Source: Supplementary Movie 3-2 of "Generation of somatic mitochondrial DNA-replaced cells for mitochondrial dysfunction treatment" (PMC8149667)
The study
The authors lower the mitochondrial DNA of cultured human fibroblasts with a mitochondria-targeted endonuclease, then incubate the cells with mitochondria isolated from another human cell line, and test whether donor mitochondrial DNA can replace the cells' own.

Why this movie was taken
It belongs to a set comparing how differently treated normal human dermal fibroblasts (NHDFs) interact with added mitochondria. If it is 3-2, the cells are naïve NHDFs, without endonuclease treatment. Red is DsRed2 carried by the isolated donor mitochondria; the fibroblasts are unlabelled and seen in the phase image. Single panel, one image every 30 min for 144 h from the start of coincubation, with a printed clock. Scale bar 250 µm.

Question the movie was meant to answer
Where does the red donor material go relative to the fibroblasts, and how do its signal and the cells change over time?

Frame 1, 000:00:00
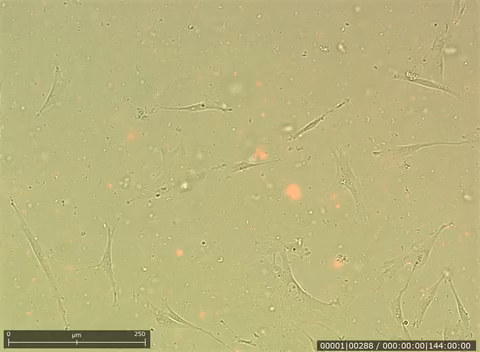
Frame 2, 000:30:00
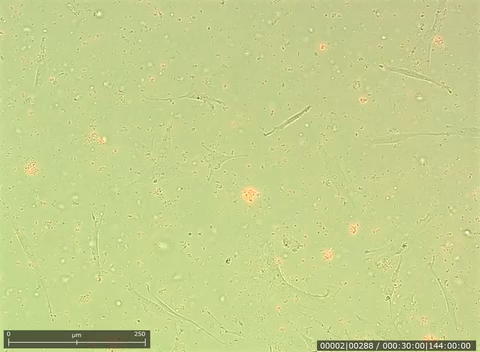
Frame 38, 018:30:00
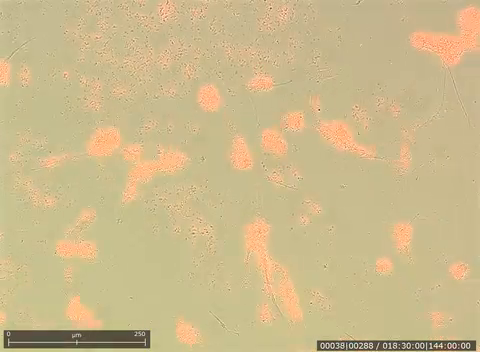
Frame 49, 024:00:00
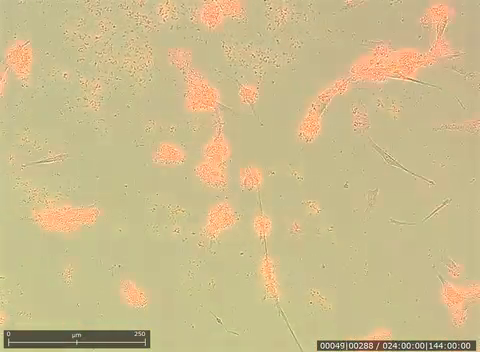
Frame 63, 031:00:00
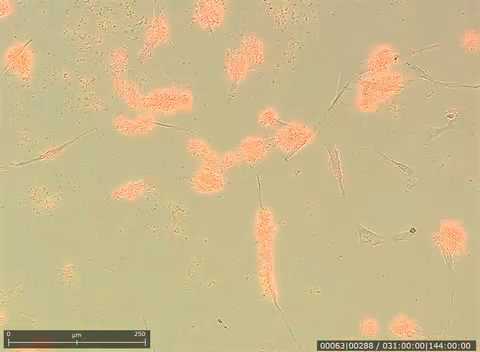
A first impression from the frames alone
The donor carpet condenses into masses faster than the few visible fibroblasts seem able to sweep it. Seen: particles are scattered over most of the field at about 4 h. By 12 h much of the floor is bare, and material sits in compact or cell-shaped masses with sharp-edged particle islands between them. Only about a dozen fibroblasts are visible at the start. Inference: a rough swath estimate (crawl speed times body width times a few hours) covers only a small part of this area. Sweeping by cell bodies, as in my notes, may therefore be incomplete. Isolated mitochondria may also stick to one another, or to a protein film, and retract as a cohesive sheet toward cells that pull on its edge. Persisting islands would then be pieces torn free of the sheet. Heavy compression near 8 h and uneven settling could exaggerate the speed.

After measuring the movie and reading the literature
Fibroblasts probably sweep up the donor mitochondria
Added mitochondria clear from about a third of the lower half of the floor by 12 hours, and 49 of 54 patches that cleared between 10.5 and 18.5 hours had a cell-borne red mass pass close by, so about twenty crawling cells look sufficient, although the fastest early phase is hidden by video compression.

The question was whether a carpet of donor mitochondria pulls itself together faster than a few fibroblasts could sweep it. The limits come first: compression erases particle texture in frames 11-19, when much of the clearing happens, no cell-free or fixed-cell control exists, and contact could be scored only from red masses.

The clearing is real. At 2.5 h hardly any floor is bare. By 12.5 h about a third of the lower half is bare while the upper left stays almost covered, and by 18.5 h bare floor reaches 58% at lower right and 10% at upper left. But frame 1 enlarged shows roughly 20 fibroblasts, not a dozen, and 19-26 red masses appear later, many with processes sticking out. They are best read as loaded cells.

Can cells cover the ground? Masses move at a median 22 um/h, and over frames 22-38 their outlines touch 48% of the field, gaining 5-6% per hour. Uncoated fibroblasts add to this.

Does clearing follow contact? In that window 49 of 54 cleared tiles had a mass within 20 um, against 30% of kept tiles. Shifted maps give 47% (p = 0.017); frames 6-22 agree (91% of 108, p = 0.0015), with degraded middle frames. None of 49 timed tiles cleared before a visit. Against this, 5 of 54 had no mass within 20 um, about half of closely visited tiles did not clear, nearness is common in so busy a field, and over frames 22-50 the distance trend flattens.

Does untouched carpet move? After frame 21 every tile that could be matched stayed within about a pixel, including 18 of 18 over 10 h; but 16 of 34 could not be matched. The method recovers 81 of 106 imposed shifts. Before frame 8 a few tiles do move without a red mass near. The clearest is dominated by one granule at the margin of a spread fibroblast, moving toward it; the others were not followed. Cell-poor carpet in movie 2-1 holds its pattern up to 8 h where matched (33 of 57 tiles).

The best account is ordinary: motile fibroblasts gather settled particles and leave cleared ground (about 80%). The paper already says naive and mock cells seem to gather mitochondria into very large surface aggregates, and clearing of bead layers by motile cells is an established assay. An early or short-range cohesive pull remains possible. A cell-free well imaged uncompressed every few minutes would settle it. Whether gathered particles are inside cells is not shown.

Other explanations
1. Cohesive sheet retracting toward cells (first reader). Predicts neighbours shifting together before contact. FOR: in frames 3-8 a few tiles moved more than 3 pixels with no red mass near: 6 of 21 matched tiles (frames 3-4), 5 of 62, 5 of 105, 4 of 127, 3 of 139 in the next pairs, some as overlapping neighbours. The most persistent patch, near x 250, y 250, moved 4-6 pixels in three of four steps. AGAINST: in fine mapping that patch is one dark granule dominating the match, with the few matched tiles farther out still, beside or over the thin margin of a fibroblast seen in frames 1-3 and moving toward it. This fits surface transport (inference). The other early moving tiles (near x 414, y 78; x 158, y 180; x 400, y 254 and others) were not followed up; settling, a nearby cell or chance matches may explain them. From frame 21, 0 matched tiles moved more than 3 pixels. About 10% as main cause before 10 h; unlikely after.
2. Clumping without cells. Match falls from 0.57 over 2 h to 0.38 over 5 h and islands look lacier, so clumping of a few um, or codec noise, is possible. Large-scale: 2-1 carpet stays dispersed. 4%.
3. Uneven settling plus compression. Adds to the apparent jump near 8 h, but all quadrants were covered at frames 5-7. 6%.
4. Loss into medium or digestion: not tested; cannot explain masses growing beside cleared ground.

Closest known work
PMC8149667 (source; passages opened): same gathering in the same movies, one sentence; no clearing map.
PMC2195451 (passages opened), nearest outside: motile cells clear a layer of beads (about 400 nm best) along their paths; it cites Albrecht-Buehler 1977 (not opened). Differs: beads, not mitochondria.
PMC4190914 (passages opened): same method lineage; 6 h time-lapse of cells engulfing isolated mitochondria attached to their surfaces; no floor clearing in passages read.
PMC4868981 (passages opened): cells engulf isolated mitochondria with extensions; TEM.
PMC5634993, PMC7404190: search listing only, not opened.
Left as new: only the measured timing and spatial link of clearing to passing masses in one movie, a detail rather than a new phenomenon.

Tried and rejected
First displacement run with a high contrast cut left too few tiles; rerun with a lower cut. Tracking tiles on the red masses as a positive control failed (10 of 206 tiles matched over four pairs), probably because masses deform; replaced by a synthetic shift (81 of 106), which does not mimic deformation. The moving patch in frames 4-8 was pursued as a sheet candidate and traced mainly to one granule; other early moving tiles were not pursued. My earlier statement that this patch was the only coherent motion was too strong and is withdrawn.

